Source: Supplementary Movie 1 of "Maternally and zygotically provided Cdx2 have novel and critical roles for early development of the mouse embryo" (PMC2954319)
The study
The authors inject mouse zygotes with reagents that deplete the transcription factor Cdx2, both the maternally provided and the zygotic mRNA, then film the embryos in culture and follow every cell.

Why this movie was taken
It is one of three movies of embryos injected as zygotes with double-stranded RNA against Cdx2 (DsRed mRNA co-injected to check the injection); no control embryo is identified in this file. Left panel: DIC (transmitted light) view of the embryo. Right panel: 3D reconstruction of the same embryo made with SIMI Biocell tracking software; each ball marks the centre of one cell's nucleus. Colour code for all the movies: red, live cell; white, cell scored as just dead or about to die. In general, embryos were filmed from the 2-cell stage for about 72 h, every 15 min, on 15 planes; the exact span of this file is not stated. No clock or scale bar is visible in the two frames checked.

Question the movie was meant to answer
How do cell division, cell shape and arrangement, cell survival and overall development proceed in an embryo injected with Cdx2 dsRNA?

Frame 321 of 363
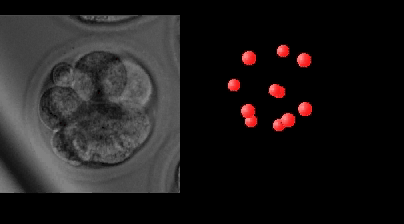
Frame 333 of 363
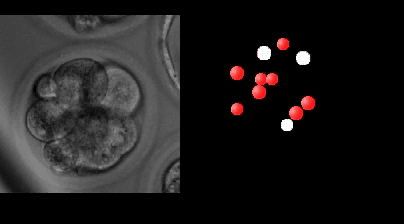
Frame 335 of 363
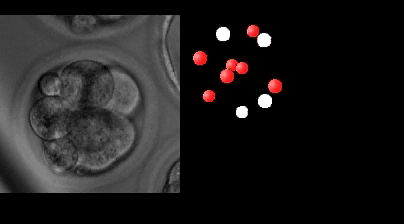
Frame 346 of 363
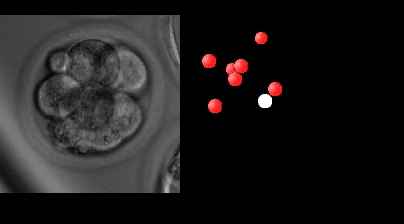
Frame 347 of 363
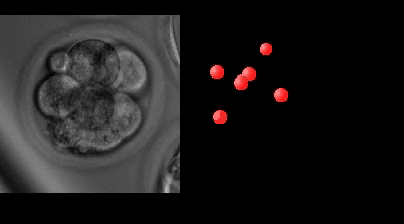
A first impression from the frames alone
The four late deaths appear to be two complete sister pairs. Seen in frames: following balls by position and size, the two upper nuclei scored dying at frame 333 run back to the left and upper-right nuclei that replaced one upper nucleus between frames 124 and 135, lying on either side of its former position. The upper nucleus between them, smaller and apparently deeper, stays live. The other two deaths (one by 333, one by 335) are the lower pair that arose together by frame 217 and stayed together through 321. Inference: death may follow shared ancestry, such as an inherited mitotic error, DNA damage or unequal reagent inheritance, rather than striking at random. The notes mention common ancestry only in passing and describe the upper deaths as a cluster. The frame-268 death is an exception, since its apparent sister stays live.

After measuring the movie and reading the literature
Late-dying embryo cells are two sister pairs
In this one Cdx2-depleted mouse embryo the four cells scored as dying late are two complete pairs of sisters, as the paper's own printed family tree shows; whether ancestry causes the deaths is untested, and shared fate of dying sister cells in mouse embryos was already published in 2016.

What cannot be settled comes first: the cause of these deaths is untested, and the decisive comparison, all 18 lineage files against controls, is not possible from the published files.

The embryo is one of three filmed after injection of Cdx2 dsRNA into the zygote, and it barely passes the 8-cell stage. The first reader said its four late deaths form two sister pairs. That is right, four of four. The last 4-cell blastomere to divide, at frame 129, leaves one daughter on each side of its old position; neither divides again and both are scored dying at 333, while the deeper nucleus between them lives. The lower pair comes from one mother at 215-217, stays close or overlapping, and is scored dying at 333 and 335.

The paper settles the ancestry. Movie 1 is the embryo of Fig 2D, and its printed tree dashes exactly one undivided 8-cell pair, one pair from a fourth cleavage, and a fifth cell with a live sister. Movie events match branch heights (r=0.999). The fifth death is first cousin to the lower pair.

Two details change. The last cell goes white, red, white again and disappears only at 347, so white is a human score that can be reversed, as in movie 2. And the DIC panel is out of step and shows no obvious lysis of the upper-right cell.

Does death follow ancestry? The evidence is mixed. In the four Cdx2-dsRNA trees printed with deaths, 10 of 18 dead cells are in complete pairs and 8 are not. Pooling D-F gives five pairs against 1.5-1.7 expected, p=0.006, or 0.0025 when shuffled within generation. But no embryo is significant alone. Without the embryo that raised the idea p is 0.028, and 0.13 if a just-born pair is also dropped. The trees were chosen by the authors and read by eye. One siRNA embryo suggests a sister pair and two non-sister neighbours turning white together; in another I did not trace kinship. Chance, exact age, position and batch scoring remain possible.

The nearest precedent I opened found both sisters dying more often than chance in mouse chimeras with induced aneuploidy (13.3 against 5.6%, 321 pairs). Early death also occurs in maternal-zygotic Cdx2 knockouts. So the pairing is plotted in the source and its general form is known; only its testing in Cdx2-depleted embryos is left, a modest question.

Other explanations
1. Chance (about 20%): for this embryo's five deaths two or more complete pairs occur in 7-10% of shuffles; the other embryos add only weak support (p=0.028, or 0.13 without the just-born pair). 
2. Observer batch scoring (about 15%): three of four turn white in one update and the fourth in the next; white is not final (red again here at 337; in mmc2 an upper-left ball is white at 254, 256 and 260 and red between). Explains synchrony, less well why sisters were picked. 
3. Shared stage or shared position (about 15%): generation-matched shuffling does not remove the excess, but exact age was not matched. Contact is plausible for the lower pair and poor for the upper; mmc4 suggests non-sister neighbours can turn white together. 
4. Tracking swap (below 5%): overlaps at about 143-250 and 217-330 allow it, but the authors' tree gives the same relations.

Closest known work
PMC4820631 (opened in passages; Nat Commun 2016), nearest: in mouse chimeras with reversine-treated cells, 321 ICM sister pairs, both sisters died more often than chance (13.3 vs 5.6%, P<0.001) and both survived more often; common ancestry predicts common fate. Same: tracked mouse preimplantation lineages and sister-pair apoptosis. Differs: aneuploidy model, ICM, later stage, no Cdx2 depletion. Left as new: only the Cdx2, 8-16-cell setting, and only as a suggestion. 
PMC4319684 (opened in passages): Cdx2 maternal-zygotic knockouts have early cell death (4.1 vs 1.7 dead cells per embryo in maternal-only); no sister analysis in the passages read. 
PMC6303304 (opened in passages): correlated time-to-death in sister leukaemia cells under vincristine. 
PMC2954319 (opened): source; plots the tree.

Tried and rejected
Tracking error as the source of the pairing: rejected, fits and printed tree agree. Simultaneous death of all four: rejected. Frame-268 death as unrelated: it is the lower pair's cousin. Universal pairing: rejected, 8 of 18 dead cells in four trees had a sister that did not die. Generation alone as the cause: not enough in the pooled shuffle. Confirming death from DIC: not possible. My first report counted 3 discordant cells in 2F; corrected to 2 with a live sister and 1 whose sister divided. Automatic ball counts fall by one or two when balls overlap.

